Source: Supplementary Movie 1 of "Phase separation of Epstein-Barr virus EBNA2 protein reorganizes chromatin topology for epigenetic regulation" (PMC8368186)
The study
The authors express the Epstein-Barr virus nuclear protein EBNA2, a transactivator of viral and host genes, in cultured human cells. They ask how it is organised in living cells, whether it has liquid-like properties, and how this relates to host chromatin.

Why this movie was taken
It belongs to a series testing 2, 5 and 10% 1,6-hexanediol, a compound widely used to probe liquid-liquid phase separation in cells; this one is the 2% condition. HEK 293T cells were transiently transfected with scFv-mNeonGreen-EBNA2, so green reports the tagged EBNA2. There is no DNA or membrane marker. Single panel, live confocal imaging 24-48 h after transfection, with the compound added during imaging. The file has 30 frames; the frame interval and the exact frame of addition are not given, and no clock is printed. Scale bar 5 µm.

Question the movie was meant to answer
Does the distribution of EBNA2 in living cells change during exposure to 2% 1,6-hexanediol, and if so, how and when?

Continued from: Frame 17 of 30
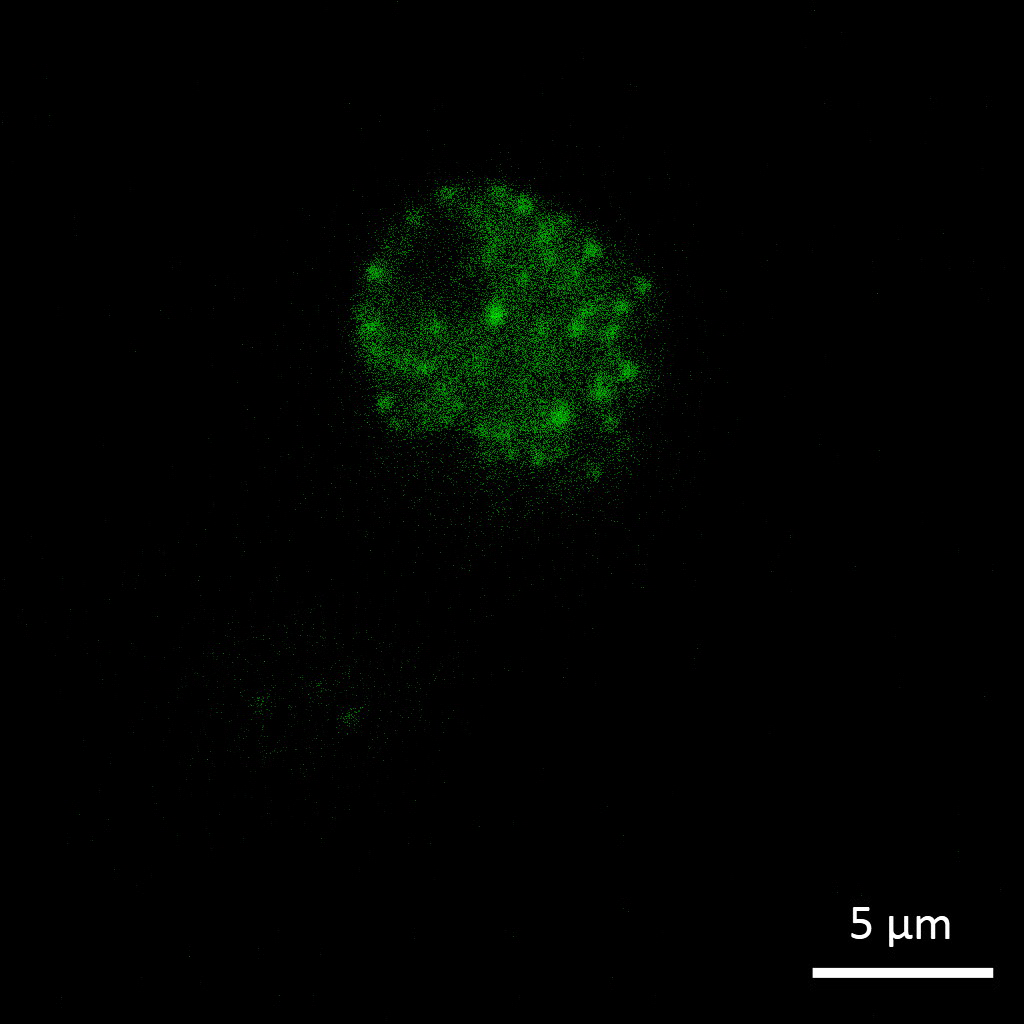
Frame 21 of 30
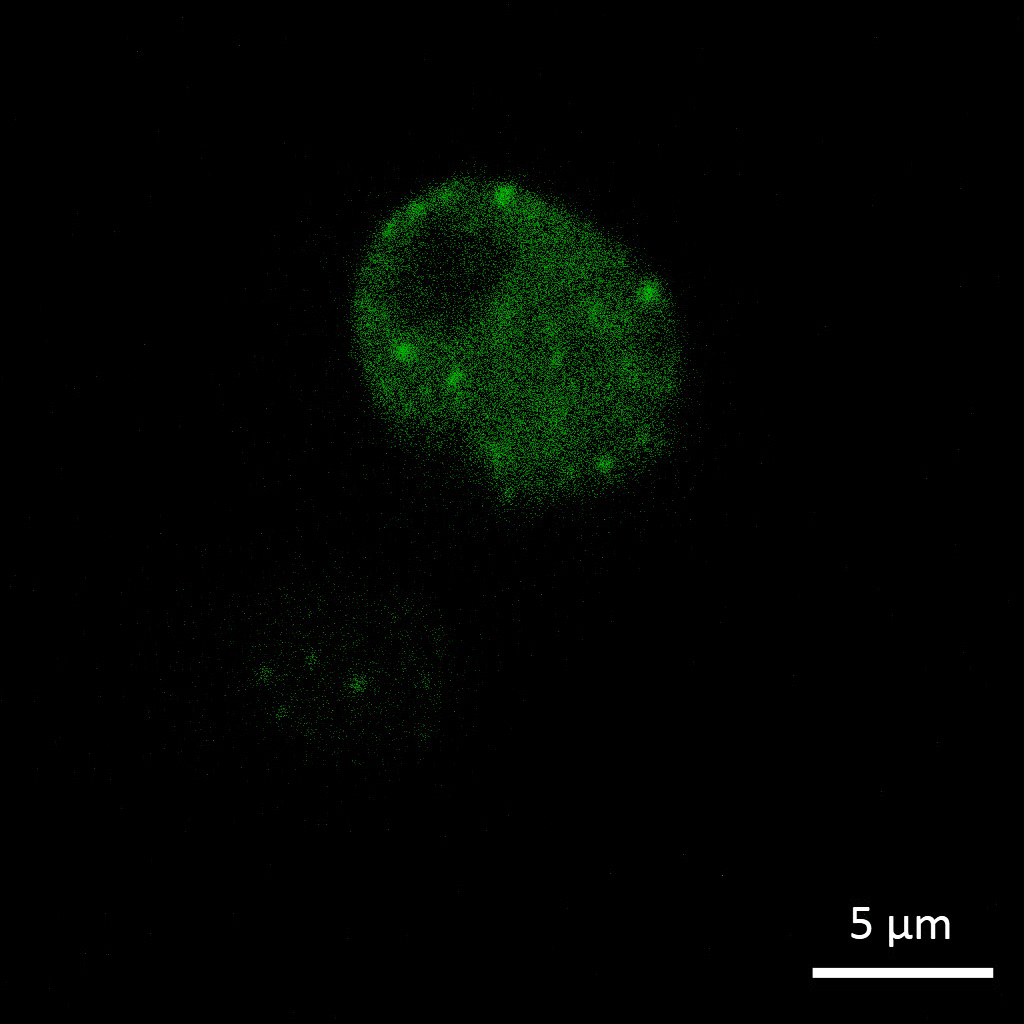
EBNA2 in the bright nucleus now moves largely from foci into the diffuse nucleoplasmic pool, strengthening the case for hexanediol-driven release. The foci at frame 17 fall to roughly ten clear ones, while the signal between them becomes fuller and more even. The optical plane travels back through levels already seen: the nuclear section widens from about 60 to 70 µm², its size at frames 9-10, and the left interior pair, the top rim row and an upper right rim focus reappear in their earlier arrangement. At frame 9 that arrangement lay among dozens of foci; at frame 21 the nucleoplasm is about half again as bright and most of the other foci are gone. Focus shift therefore cannot account for the main loss, and the widening needs no nuclear swelling.

The large lower right focus spreads into haze by frame 18 and the central one fades until frame 21. Both were also weak or blurred around frame 9, so their loss may be partly focal. The left interior pair and the right rim focus were among the brightest at frame 9, so the foci still clear may be those that began with the most EBNA2, though stronger contacts or chromatin anchoring could also preserve them.

The dim neighbour regains several faint foci as it re-enters the plane, over a brighter haze than at frame 9 and with fewer strong foci, which suggests that it too has begun to release EBNA2.

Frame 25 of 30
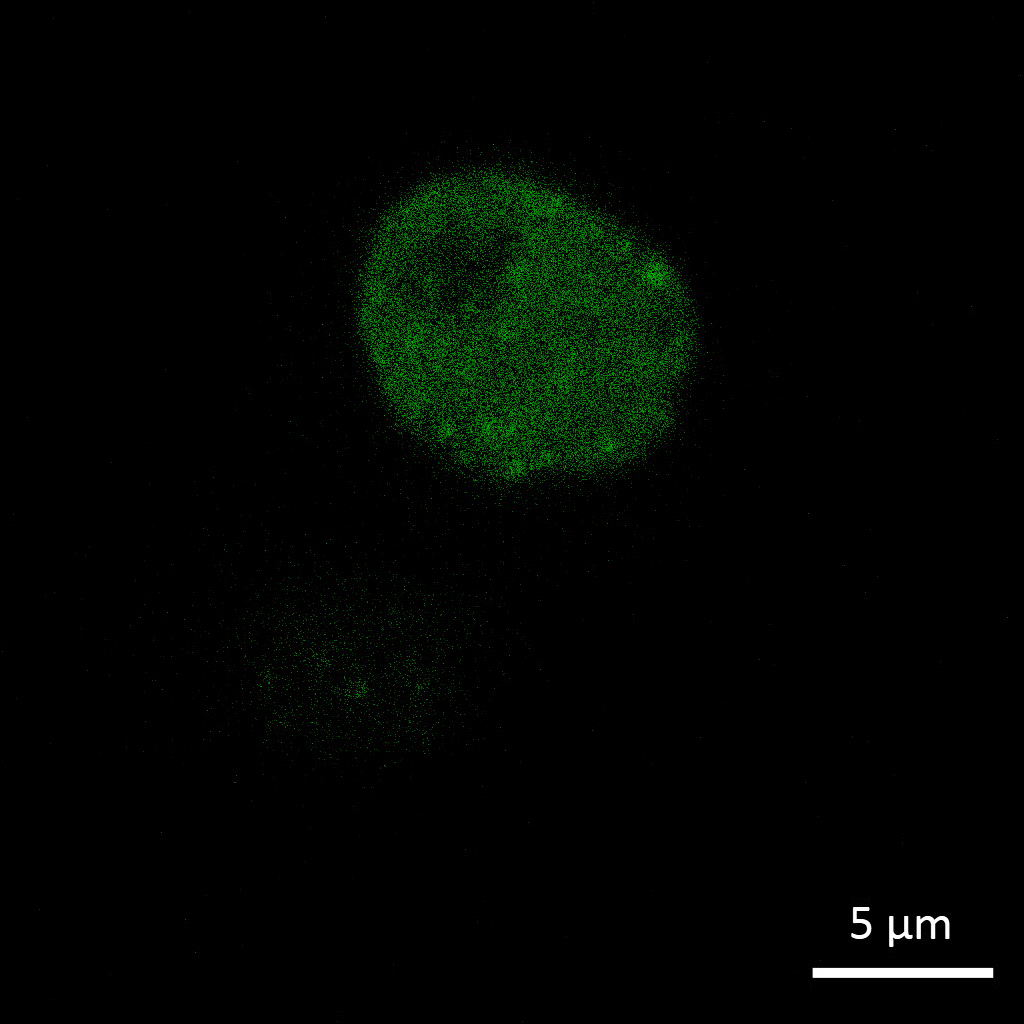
EBNA2 in the bright nucleus is now mostly dispersed through the nucleoplasm. The two left interior foci that had lasted so long stay compact through frame 23, weaken sharply at frame 24 and merge into the diffuse signal by frame 25. The top rim foci fade more gradually. The upper right rim focus is still the clearest, but its contrast has dropped by about a third since frame 21, and only a few faint ones remain along the lower rim.

The presumed nucleolus shrinks from about 2.7 to 1.7 µm across and looks hazier at frames 24-25, much as it did when it first entered view at frames 7-8. The plane has therefore probably returned to about that level, where the left interior pair was blurred, so focus contributes to the pair's abrupt loss. Yet at frames 7-8 about 50 foci occupied this level, whereas now only a handful are distinct and the nucleoplasm is about half again as bright. That favours real release, as expected if 2% hexanediol is weakening EBNA2 contacts.

The nuclear section stays close to 70 µm², as at frame 8, so there is no sign of swelling. The dim neighbour keeps a steady section while its foci fade to about one and its haze brightens slightly. That parallels the bright nucleus and suggests dispersal there too, although its signal is weak.

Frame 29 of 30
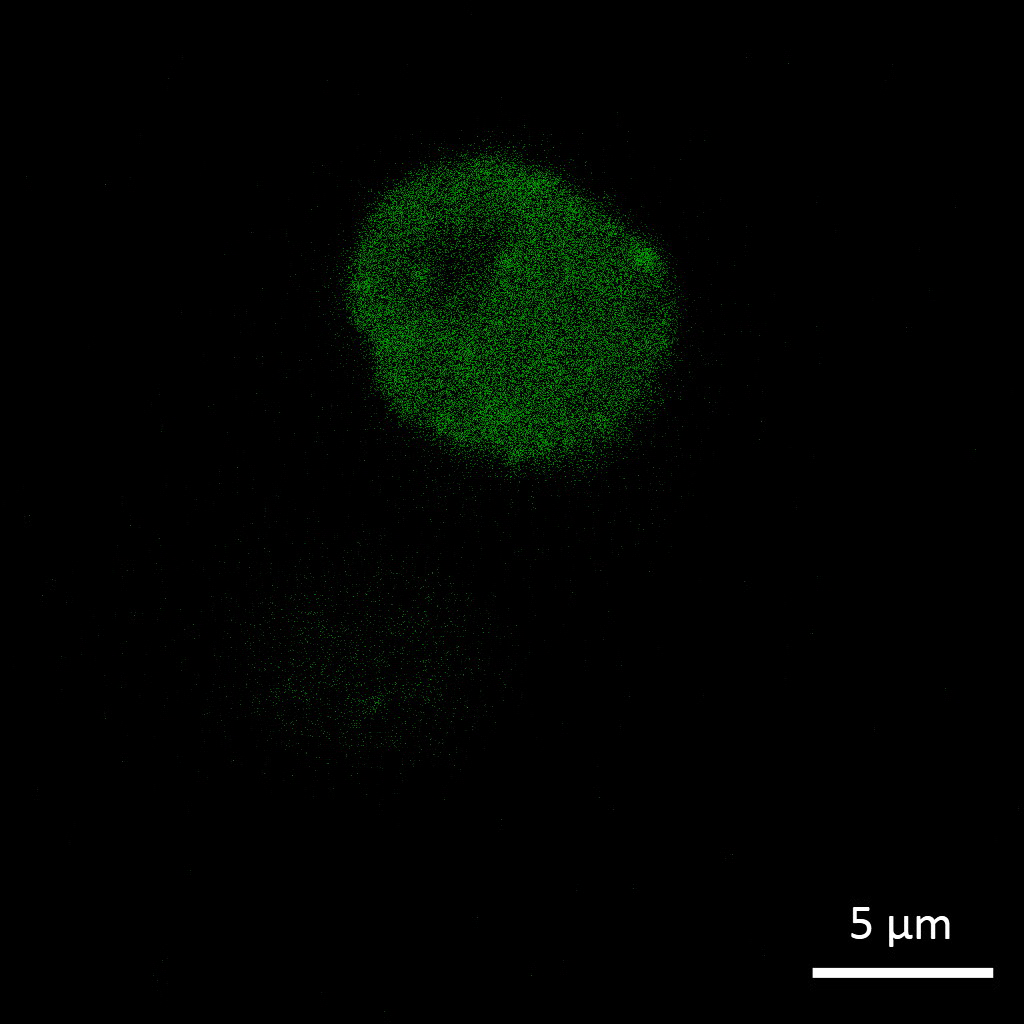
EBNA2 in the bright nucleus approaches a nearly uniform distribution as its last foci continue to weaken. Several small foci along the lower rim are still distinct at frame 26, then blur unevenly until only faint thickening remains. The signal between foci has levelled off, so most EBNA2 able to leave has probably done so. The upper right rim focus remains, but less than half as prominent as when it was among the brightest, around frames 8-10. It is therefore more likely losing EBNA2 slowly than fully resisting 2% hexanediol. Small, weak foci beside the presumed nucleolus and on the left rim at frames 28-29 could be residual clusters entering the plane.

The nucleolus-like zone darkens again at frame 26 before its edge partly fills, so its earlier haze was probably focal and not EBNA2 entry. Despite these shifts, the dense array of sharp foci does not return, which supports real redistribution.

Average EBNA2 signal across the nucleus does not fall, so bleaching cannot explain the loss of foci. It also stays confined to the nucleus, with no cytoplasmic rise to suggest gross envelope leakage. The dim neighbour retains one or two faint foci within a haze brighter than in its early, punctate state, which suggests partial dispersal.

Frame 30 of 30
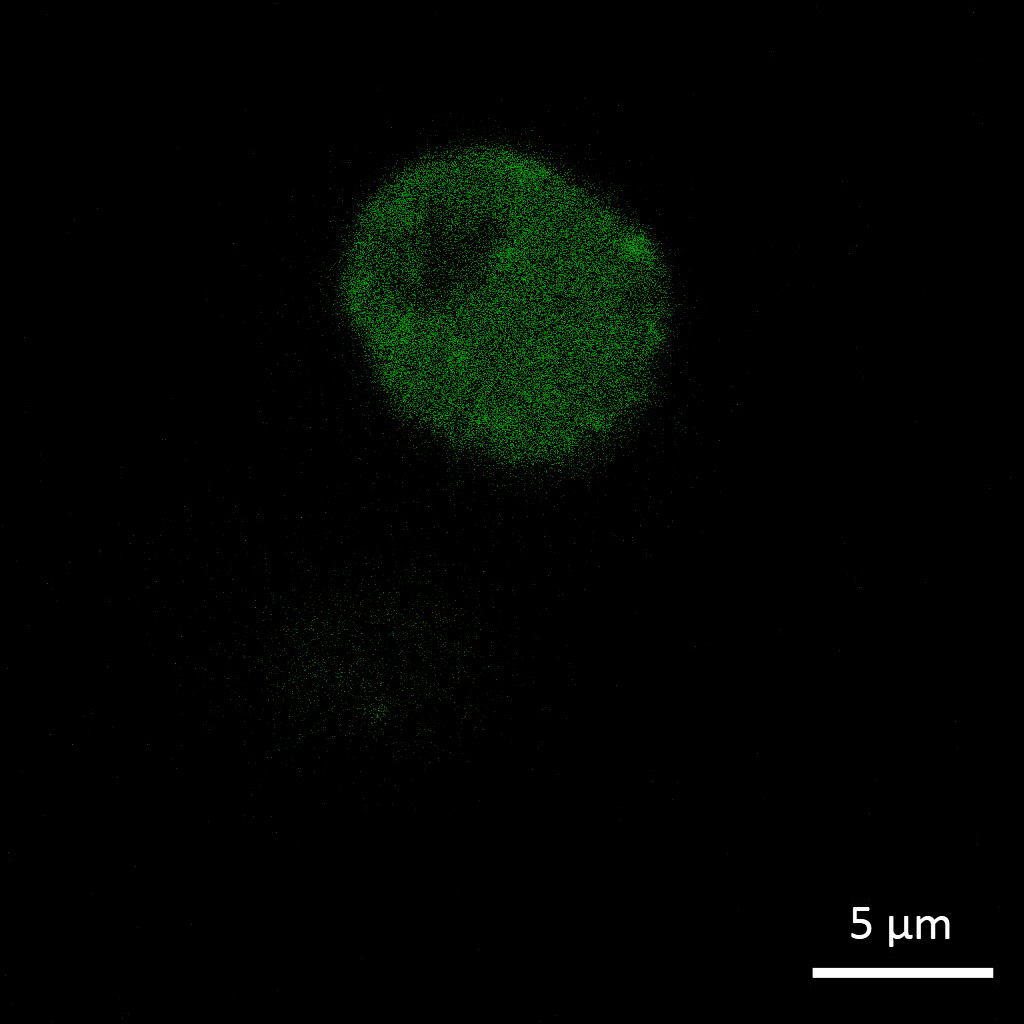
EBNA2 ends the movie largely dispersed in the bright nucleus, with no sign of foci re-forming. The upper right rim focus is weaker still, with faint thickenings on the left and lower rims and beside the presumed nucleolus. The rim focus travels with the nucleus as it shifts another 0.2 µm or so, so it is probably still held by chromatin or another nuclear structure. The nucleolus-like zone stays dark although most surrounding EBNA2 is now diffuse, again suggesting exclusion.

The dim neighbour keeps one faint focus in haze and moves slightly the opposite way; its response looks similar but is much less certain.

Across the movie, EBNA2 stays punctate until about frame 14, then disperses gradually and almost completely. That fits 2% hexanediol weakening hydrophobic contacts that help hold the foci together. With one clearly informative nucleus, a shifting plane, an unknown addition time and no washout, liquid behaviour is supported but not proven. Indirect effects could contribute: in other work, hexanediol immobilises and condenses chromatin in living human cells [PMC7898662] and already at 1% inhibits kinases and phosphatases in vitro [PMC7948595].

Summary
EBNA2 reaches chromatin through host factors, and its disordered regions can support weak multivalent contacts. In the bright nucleus it begins as about 50 foci over a weaker diffuse pool. Through frame 14 the foci largely travel with the nucleus. Their apparent turnover is mostly a wandering optical plane: it reverses near frame 4, so the starting foci reappear by frames 6-7, then moves on toward a smaller section until frames 15-16 and returns. Comparing similar levels separates focus from chemistry. From frame 14 to 17 the nucleoplasm between foci brightens by about a fifth as roughly a third of the bright foci disappear. At frame 21 only about ten clear foci remain, and the nucleoplasm is about half again as bright as at frame 9. By frame 25 the left interior foci have merged into the diffuse signal, and at frame 30 EBNA2 is nearly uniform except for a fading rim focus, faint thickenings and a dark, nucleolus-like zone.

The likeliest process is that hexanediol weakens hydrophobic contacts among EBNA2 molecules or with partners, so they leave the foci for the nucleoplasm. EBNA2 stays nuclear, arguing against gross envelope leakage, and its average nuclear signal does not fall, arguing against bleaching. The dim neighbour moves through focus too, but late in the movie it shows fewer strong foci over brighter haze than at a similar section size earlier, so it probably also disperses in part. Elapsed times are unknown.

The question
Yes, clearly in one nucleus and probably in its dim neighbour: EBNA2 changes from punctate to mostly diffuse, gradually and almost completely. Frames 1 and 7 show the punctate state, frame 13 still has many foci, frames 15-17 show the first convincing shift, frame 21 shows extensive dispersal and frame 30 the near-uniform end state. Slight release before frame 15 cannot be excluded, since the signal between foci was already creeping up as the section narrowed.

The companion movies agree. At 5% foci dissolve over about frames 7-13, and at 10% they hold steady for about 12 frames and vanish within about four; both end without distinct foci. The steady start at 10% shows that imaging itself need not disperse EBNA2, although frame intervals are not given and different cells are compared, so rates cannot be matched. At 10% EBNA2 also begins to appear outside the nucleus in the last frames, which does not happen at 2%.

The movie answers the question partly. "When" can be given only by frame, because the addition point and interval are unknown. Without an untreated control or washout, it cannot firmly assign the cause to 2% hexanediol or prove liquid behaviour; hexanediol also alters chromatin [PMC7898662] and enzyme activity [PMC7948595].

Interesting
1. The last foci to go, the upper right rim focus and the left interior pair, were among the brightest at frames 9-10, and the rim focus is less than half as prominent by the end. Slower loss from larger assemblies fits better than complete resistance. The fading is fairly certain; its cause is a guess, since anchoring to chromatin or the envelope could also slow it. Three-dimensional imaging with labelled chromatin and lamin, longer exposure and FRAP would test it.

2. The nucleolus-like zone stays dark after EBNA2 disperses, and similar dark zones persist in the 10% movie. Exclusion may therefore not depend on EBNA2 being in foci, and the zone's own organisation may survive treatment. Exclusion is moderately sure; identity is unconfirmed. Co-imaging fibrillarin and NPM1 would test both.

3. Before dispersal, adjoining foci such as the central pair stay separate for several frames, most foci move with the nucleus, and foci that leave the plane return in the same arrangement. Chromatin tethering could limit fusion, but crowding, gel-like material or a short observation time could too. Shared motion and lasting positions are quite sure, their cause much less so. Tracking foci in volumes with labelled chromatin, and comparing EBNA2 that cannot bind RBPJ, would help separate these explanations.

